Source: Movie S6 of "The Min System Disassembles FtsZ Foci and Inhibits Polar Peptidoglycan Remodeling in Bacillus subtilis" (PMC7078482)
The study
The authors grow the rod-shaped bacterium Bacillus subtilis in a microfluidic device and use time-lapse fluorescence microscopy to compare growth, division and cell wall (peptidoglycan) labelling in wild-type cells and in cells mutated for minD, a gene of the Min system, which is involved in positioning cell division.

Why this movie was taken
It is the minD mutant half of a pulse and washout experiment; a matching movie shows the wild type. The strain (DK4407) also lacks flagella (hag) and biofilm polysaccharide (epsE). Cells lie end to end in narrow parallel channels, horizontal here, in flowing LB medium at 37°C. Red is cytoplasmic mCherry, marking cell bodies. Green is BADA, a fluorescent D-amino acid incorporated where peptidoglycan is synthesized or remodeled. BADA was given for 4 min and washed out for 8 min before imaging began. Single view with both colours overlaid; 60 frames, one every 2 min, about 120 min in total. No clock or scale bar; channels are about 1.0 to 1.6 µm wide.

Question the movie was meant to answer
Where is the BADA label in minD mutant cells, and what happens to it over time as they grow without dye?

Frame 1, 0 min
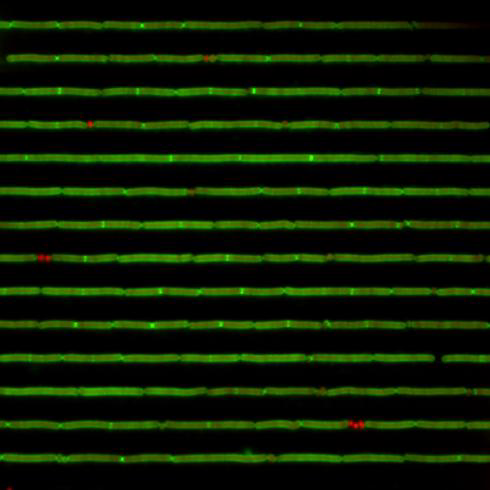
These are chains of *Bacillus subtilis* rods growing end to end. Each rod elongates by inserting peptidoglycan along its sidewall, while wall hydrolases open and shed older material. To divide, an FtsZ ring directs a crosswall that is later split into two new poles. MinD normally helps MinC and MinJ keep division away from poles and recently used division sites; without it, cells can also divide near a pole, pinching off minicells. BADA marks wall made or remodeled during the 4-min pulse, so the dye-free chase tests which wall is diluted or shed and which is retained.

At the start, the cells carry label along nearly their whole sidewalls, consistent with dispersed elongation and 8 min of chase too short to remove it. Brighter transverse bands within many rods mark septa that were probably being built during the pulse, while X-shaped junctions show where crosswalls have been reshaped into paired poles. Cell lengths are uneven. A few tiny round bodies between rods, singly or in groups of two or three, are rich in mCherry but poor in BADA. These are probably minicells formed before the pulse, with little wall synthesis of their own, though a single frame cannot establish their origin.

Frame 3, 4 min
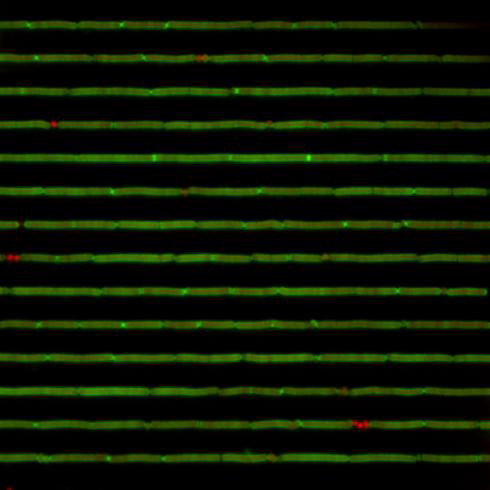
The rods keep elongating in dye-free medium, so unlabelled wall is diluting the BADA along their sides. In one chain, the span between two bright septal bands lengthened by about a tenth, consistent with a doubling time near half an hour. Growth pushes cells apart along the channels and closes a gap between two rods. Sidewall label is already somewhat weaker; turnover probably contributes, and photobleaching may too.

Division also continues. Several straight BADA bands have become X-shaped junctions, probably as hydrolases split labelled crosswalls and the two faces round into poles. That keeps pulse-labelled wall at the new poles. A few rods now show thin, dark, BADA-poor lines across their mCherry-filled bodies, probably crosswalls completed largely after the pulse that exclude cytoplasm.

The mCherry-bright minicells travel with their neighbours and stay BADA-poor, with no obvious enlargement. No new minicell can be clearly followed from its septum yet.

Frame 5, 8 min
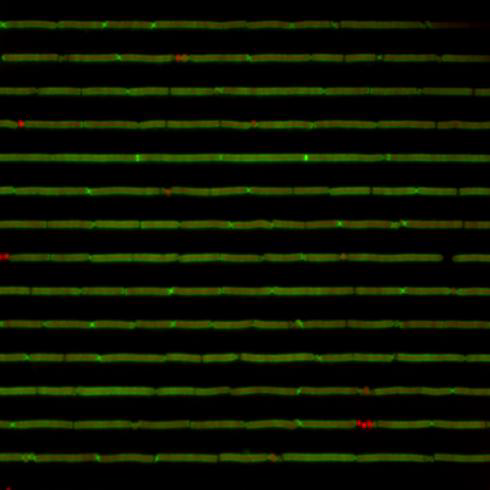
Many rods are now finishing crosswalls in dye-free medium. Dark lines that exclude mCherry have multiplied, mostly well away from existing poles. Some formed where faint BADA bands or marks were seen at 4 min, and at a few sites paired BADA edges flank a dark centre. Those septa probably began around the pulse and grew inward with unlabelled peptidoglycan, leaving label at the rim.

Older septa are being split into poles: one straight, bright band became a dimmer X-shaped junction. Elsewhere two rods separated at an existing junction, opening a gap between rounded poles. Two bright bands in another chain remain intact, and the span between them grew by roughly 9%, matching the earlier growth rate. Sidewall BADA keeps fading through dilution, probably with turnover and some bleaching, so labelled septa and junctions stand out more.

Established minicells remain mCherry-rich and BADA-poor. A faint line beside one minicell may be a new polar septum, but no new minicell release is resolved.

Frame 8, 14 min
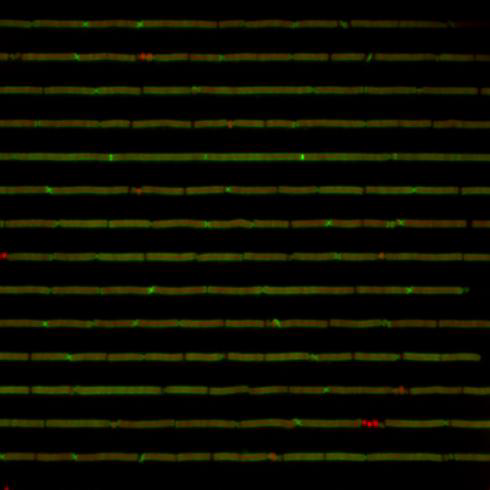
The rods are now building and splitting crosswalls made mostly after dye removal, so old and new division sites look increasingly different. Dark lines keep appearing or sharpening within rods, and several earlier ones have widened into gaps whose facing poles carry little BADA. By contrast, many X-shaped junctions labelled during the pulse stay bright while sidewalls fade further, suggesting that polar wall is diluted and turned over more slowly.

The chain with two bright straight bands is an exception. Its span grew about 14% in 6 min, again implying doubling in roughly half an hour, yet no dark crosswall appears between the bands, so elongation is outpacing division there.

Beside one minicell, the faint line noted earlier has darkened, isolating a short compartment at the rod's end. This supports polar septation, though release is not visible. Growth has pushed another minicell out of view, while the three-minicell group remains BADA-poor without obvious growth.

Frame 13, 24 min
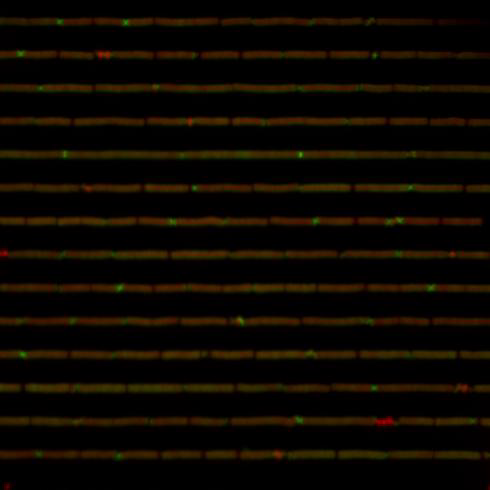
The rods have now lost about 70% of their starting sidewall BADA, and mCherry dominates their bodies. One doubling takes roughly 33 min, so growth alone would have left about 60%; wall shedding, photobleaching or both must be removing label too. Many polar junctions still hold compact BADA, although they are dimming, so pulse-labelled polar wall is longer-lived but not unchanged. At one former X-shaped junction, a dark gap has opened beside a bright spot, suggesting that most label stayed with one of the two separating poles.

In the chain with two bright septal bands, the span between them lengthened about 23% in 10 min, again a doubling time of roughly 33 min. A faint BADA mark stayed near its midpoint, so both halves elongated equally. No clear dark crosswall has appeared there, whereas a long rod in another chain gained one near its middle. Division timing therefore varies among rods growing side by side.

The paired and triple minicells remain mCherry-rich, BADA-poor and about the same length as neighbouring rods elongate. The polar compartment seen earlier has not visibly released a new minicell.

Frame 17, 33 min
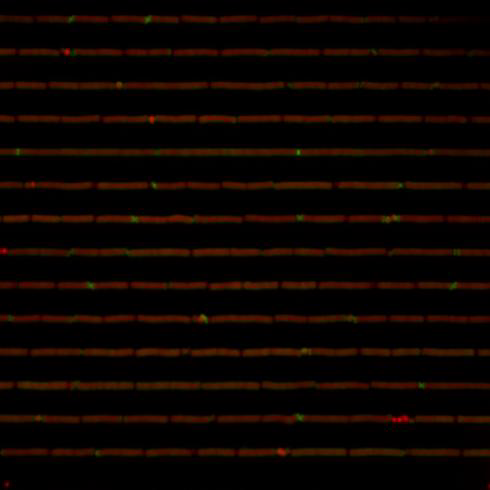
The rods have now grown so much unlabelled sidewall, while also losing label by shedding or bleaching, that BADA survives mainly at division-derived sites. Some X-shaped junctions remain distinct, though dimmer; elsewhere label now lies as two parallel bands, probably the rims of two poles moving apart.

Division continues from walls made after the pulse. One rod beside a labelled pole lengthened by about a fifth, then gained a dark crosswall near its middle, showing that MinD is not essential for medial placement. The span between the two bright septal bands grew at a similar rate, about 19% in 9 min. Its midpoint BADA mark now coincides with a clear dip in mCherry, first evident at about 28 min, so a septum begun around the pulse is probably closing there.

One of the paired minicells lost its mCherry within about two minutes at 28 min while a BADA-labelled outline stayed behind, so it probably lysed; its partner remains intact beside the shrinking shell. The triplet persists without growth. A tiny compartment under a BADA-rich cap is becoming mCherry-rich beside elongating rods. It may be a minicell made around the pulse, keeping label because it barely grows, so not all minicells need be BADA-poor.

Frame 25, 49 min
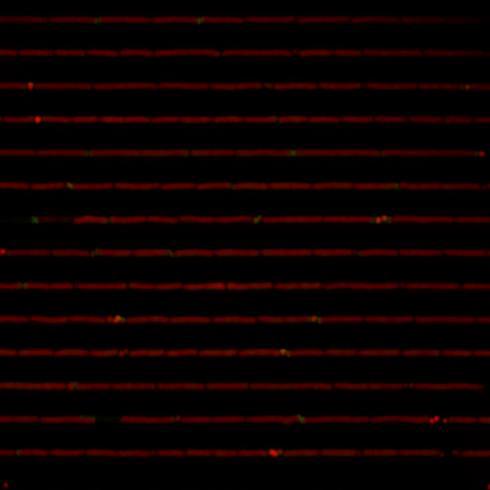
The mutant rods continue to elongate and divide, but some now lyse. At 41 to 43 min one rod lost its mCherry while a faint BADA outline remained, so the membrane probably failed before the wall was destroyed. Over the next several minutes that dark space shrank to about half its length as growing neighbours crushed the turgorless shell. In another chain, the two rods flanking an X-shaped junction have just lost most of their mCherry, yet the junction keeps its BADA, as expected for label held in wall. The cause of lysis is unclear, and these few events do not tie it to MinD loss.

Among survivors, sidewall BADA is down to about 5% of its start, far below the third or more that growth alone would leave, and junctions fade toward small remnants. In the long chain, the span from a septal band to the midpoint mark grew about 44% in 16 min. The crosswall at that mark has deepened, and since about 41 min others have appeared between it and the band, one halfway along and one halfway again. These long compartments are now catching up on division.

Several minicells keep BADA-marked edges without growing. One of the triplet lost its mCherry between 37 and 41 min, leaving two bright bodies and a faint remnant.

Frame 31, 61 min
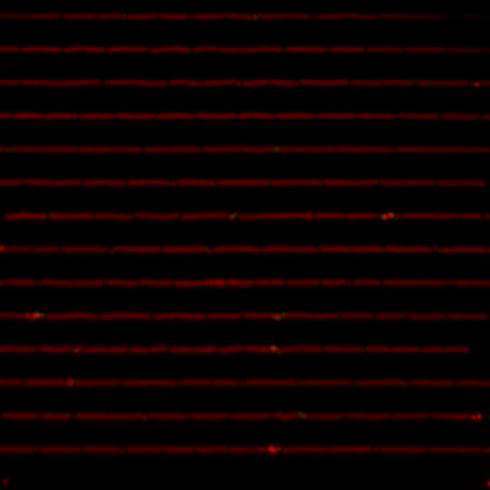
The surviving rods are still growing at full speed, and their BADA is almost invisible except at old poles and minicells; growth alone would have left over a quarter of it, so shedding, bleaching or both removed the rest. Several pairs of labelled sites moved apart by about 25% in 12 min, a doubling time of roughly 35 min. Most X-shaped junctions have faded to specks.

In the long chain, dark crosswalls now divide the span between the midpoint mark and the remaining septal band into four compartments of similar length. Division there came late, but its sites are regular and medial.

The two failing rods lost their remaining mCherry within about two minutes, while their shared junction kept BADA until neighbours' growth pushed it out of view. Rods near the end of a different chain vanished equally abruptly at about 51 min, by lysis or by leaving the channel, and the earlier collapsed shell was closed up by its neighbours.

Minicells are carried passively by rod growth. Those still in view remain compact, several with BADA-marked edges, supporting slow wall turnover without elongation. No new minicell release is resolved.

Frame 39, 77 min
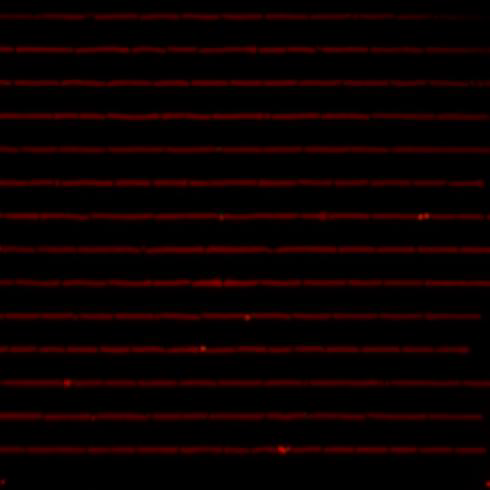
The rods continue to elongate and divide, and almost all surviving BADA is now confined to minicells and a few specks at old poles. In the long chain, the compartment next to the BADA speck gained a dark crosswall near its middle by about 69 min, and a neighbouring compartment gained one soon after. Septation there is catching up with growth, at regular spacing and without MinD.

One paired minicell kept its size while its distance from a labelled pole in the same chain grew by about 30%, a doubling time near 40 min. Its BADA nevertheless weakened, and junction specks in several chains disappeared. With little growth to dilute it, that label was probably lost through wall turnover or bleaching. The minicell gives a rough ceiling on bleaching: label at minicell-associated sites has been halving about every 20 min, whereas most rod poles faded faster between about 20 and 50 min.

Another BADA-edged minicell lost its mCherry between 69 and 71 min while faint BADA edges remained around a dark gap, so it probably lysed. Growth carried other minicells out of view. Gaps opened near several chain ends within minutes and mostly closed again; chain separation or lysis could explain them. No minicell release is resolved.

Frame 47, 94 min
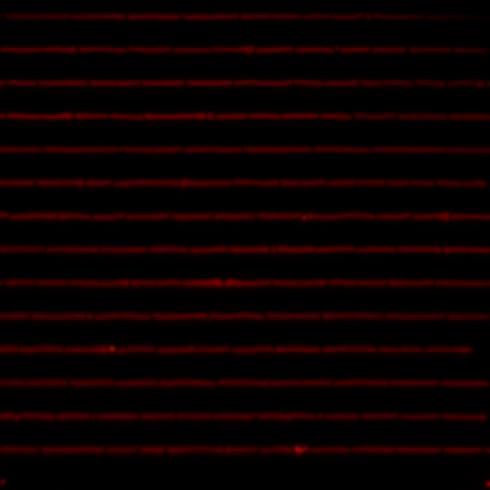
The rods keep elongating in the chase, but this interval shows minicells dying as well as being carried along. In one chain an mCherry-rich minicell disappeared within about two minutes, leaving a small dark gap that its neighbours closed by 83 min. Another, BADA-marked, dimmed and lost its mCherry by 85 min, but its BADA-labelled outline stayed in the gap for several minutes before rod growth closed it. A wall left behind without cytoplasm points to lysis rather than escape from the channel. The paired minicell was pushed out of view instead, still compact.

A possible birth is also under way. At an old pole junction that once carried BADA, one dark line at 83 min has become two closely spaced lines by about 92 min, with a sliver of mCherry between them, as expected if a new septum formed right beside an old one. A similar pair had appeared in another chain by 79 min. Tilted poles could look alike, so neither is certain.

A BADA speck and a widened site moved apart by about 38% in 17 min, a doubling time near 37 min. Another chain lost its terminal cells, probably into the flow, and growth refilled the space.

One minicell still carries clear, though weaker, BADA; almost no other label remains. Slight defocus softens the crosswalls late on, so their fainter look does not mean division has stopped.

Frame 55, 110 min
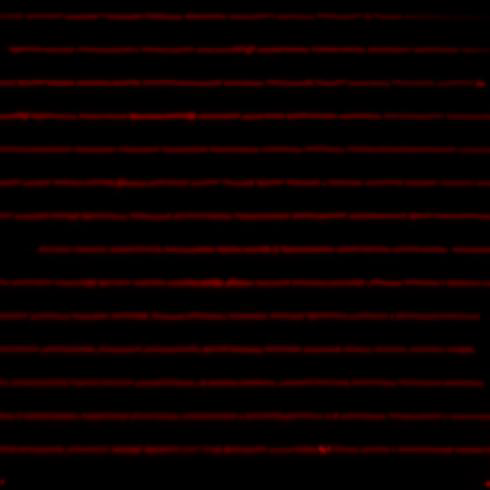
The surviving rods keep elongating, but two lyse in this interval. In one chain a rod's mCherry turned dim at 98 min and was gone two minutes later, and neighbours filled the space by about 110 min. In another, near the chain's end, a gap opened by 102 min, mCherry dropped sharply by 104 min, and the rod was gone by 108 min. The dim stages favour cytoplasm leaking out over simple departure from the channel. Gaps in other chains are more ambiguous and could be pole separation, washout or lysis.

Growth is uneven too. One mCherry-bright rod stayed nearly the same length for about 14 min, while the stretch next to it lengthened by roughly 39% in 16 min, a doubling time near 34 min. Slower growth would dilute its mCherry less.

The last clearly BADA-marked minicell stayed compact and kept its label until neighbours pushed it out of view by 110 min. The compartment between paired dark lines at an old pole junction has widened and filled with mCherry, which strengthens the case for a new minicell there, and similar doublets persist in two other chains. A compact mCherry-rich body has also sharpened at one chain's end; its origin is unclear. Almost no BADA remains in the rods.

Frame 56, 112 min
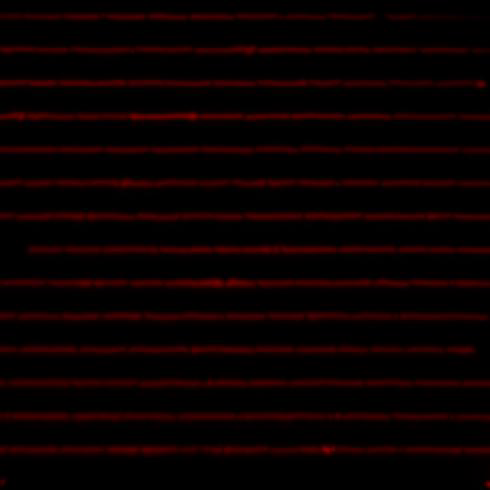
The surviving rods are still elongating at close to their earlier rate. In one chain, several rods together lengthened by roughly 4 to 5% in two minutes, a doubling time a little over 30 min. Growth also pushed exposed chain ends outward, and one advancing end has reached the edge of the view.

The mCherry-bright rod beside growing neighbours again barely lengthened, which strengthens the case for locally slow growth.

In another chain, a narrow mCherry-filled compartment lay between two closely spaced crosswalls until 110 min; now a dark gap of about its size lies there, and the long rods on both sides keep their mCherry. That compartment, probably a minicell, may have lysed or slipped away as the poles separated. Elsewhere a gap nearly closed, and the adjoining rod may be gaining a medial crosswall, though it is still faint. Only the barest BADA traces remain at two junctions, leaving almost no pulse-labelled wall to follow among these cells.

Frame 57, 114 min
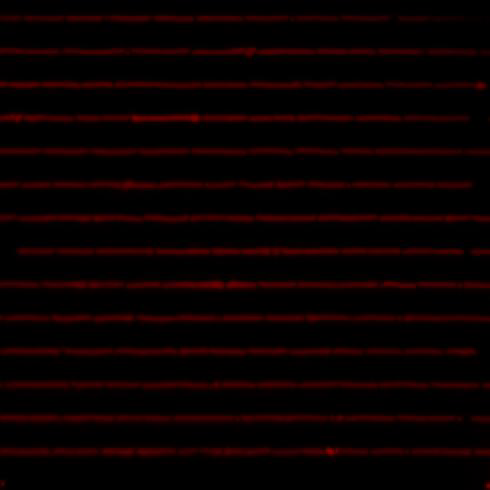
Daughter cells keep separating, and two chains have shed their outermost cells. In each, the remaining chain now ends at a blunt pole where another rod followed two minutes ago. No dim, emptied body is left behind, so hydrolases probably finished splitting the shared crosswall and flow or cell pushing carried the free cell off. Lysis within the interval cannot be excluded.

Two other chains show what may be the step before this: existing junctions near their ends opened into gaps, with mCherry kept in the cells on both sides. That fits pole separation.

Growth is unchanged. One stretch of rods lengthened about 4%, a doubling time near 35 min, pushing its exposed end outward. The mCherry-bright rod gained only 1 to 2%, still lagging. Several dark crosswalls look crisper, from maturation or slightly better focus. Almost no BADA remains, and no minicell release is resolved.

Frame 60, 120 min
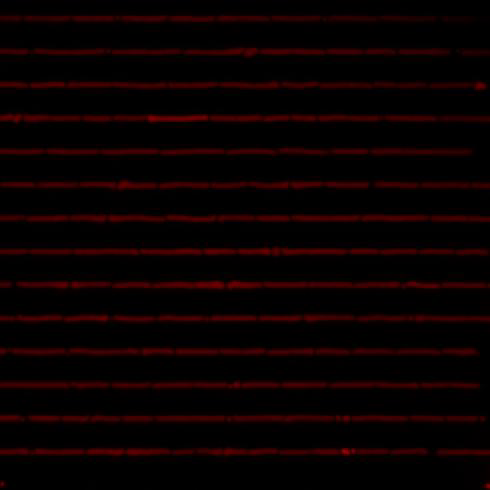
The minD rods end the chase still elongating and separating at nearly their original pace. One stretch grew about 12% in 6 min, a doubling time near 36 min. Hydrolases are probably still splitting finished crosswalls: one junction opened by 116 min and stayed open with mCherry on both sides, while other chains lost outermost cells without leaving emptied bodies.

The slow, mCherry-bright rod barely changed until 118 min, then appeared about a tenth shorter as the bright knob at one end vanished. That knob may have been a separate small compartment that lysed or slipped away, so earlier lengths may have included it.

Several chains hold tiny mCherry-bright compartments between closely spaced dark lines. The clearest lies at an old pole junction that had shown a single dark line; its space is now split by a third line into what look like two small bodies, consistent with repeated septation at one site without MinD. Min mutants in other work can make up to four minicells in a row because the division machinery is not dismantled (PMC2844427). Sharper focus helps reveal these lines, so the exact moment of septation is not known.

One minicell present since 0 min is still in view, mCherry-rich and compact after more than three rod doublings, so it has hardly grown at all. Almost no BADA remains anywhere.

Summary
*B. subtilis* rods elongate by inserting sidewall peptidoglycan, divide by building a crosswall, and rely on hydrolases to split it into two poles. At 0 min, BADA covered sidewalls, bright septal bands and X-shaped junctions. By 14 min, labelled crosswalls had become X-shaped junctions, probably through splitting, while dark, BADA-poor crosswalls, mostly built after the pulse, multiplied. Spans doubled in about 30 to 40 min throughout. Sidewall BADA halved about every 12 min and was near 5% by 49 min, much faster than growth dilution alone, so shedding, bleaching or both contributed. Polar label lasted longer but faded to specks by 61 min, and almost none remained by 110 min.

Without MinD, many crosswalls still formed near mid-rod. Tiny mCherry-rich compartments, probably minicells, were present from the start and were pushed along by growing rods; one stayed compact for all 120 min. Several lost their mCherry abruptly between 28 and 85 min, some leaving BADA outlines, so they probably lysed. Late on, single dark junctions in a few chains became closely spaced pairs (75 to 104 min), probably new minicells forming beside old poles. A few rods also lost mCherry at 41, 49 to 51, 98 and 104 min. The matching wild type contains many emptied, BADA-labelled cells too, so rod lysis need not come from MinD loss.

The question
After the pulse, BADA lies along sidewalls and is strongest at septa and junctions that become poles (0 and 14 min). Sidewall signal is diluted and otherwise lost, while poles and some minicells keep label longer (61 min), and almost none is left by 110 to 120 min. Minicell label, which growth barely dilutes, halved about every 20 min; bleaching should be no faster than that unless minicells are being exposed differently. Most poles faded faster between about 20 and 50 min, which fits continued polar wall remodeling without MinD. In the matching wild-type movie, label at division sites outlasted the mutant's in that later window (halving in about 14 against 9 to 10 min) although sidewalls faded no more slowly in the mutant. Earlier windows, and the brightest sites alone, showed no clear difference, and bleaching was not measured directly, so the link to MinD is suggestive.

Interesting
1. Some minicells kept BADA when most rod poles had faded to specks (61 min; the last clear one until just before 110 min). Bleaching alone would not readily explain the difference, so wall turnover may need active growth or division machinery that minicells lack. Confidence is moderate, since the best-labelled minicells are the easiest to follow. Quantify decay against a bleaching control and in hydrolase mutants.

2. One chain held compartments that grew unusually long, divided at the midpoint mark by about 28 to 33 min and then into regular quarters by 49 to 61 min. FtsZ may have been tied up elsewhere: in the authors' FtsZ movie of a minD mutant, foci sit at many junctions between cells, and division proteins stay at poles in other min mutants (PMC2844427). The delay is clear, the cause a guess. Image FtsZ alongside BADA in the same mutant, and raise FtsZ levels.

3. One mCherry-bright rod barely lengthened beside growing neighbours (about 96 to 120 min). Slow growth could concentrate mCherry, perhaps through stress or faulty chromosome inheritance. The slow growth is fairly certain, the cause unknown. Add nucleoid and stress reporters.

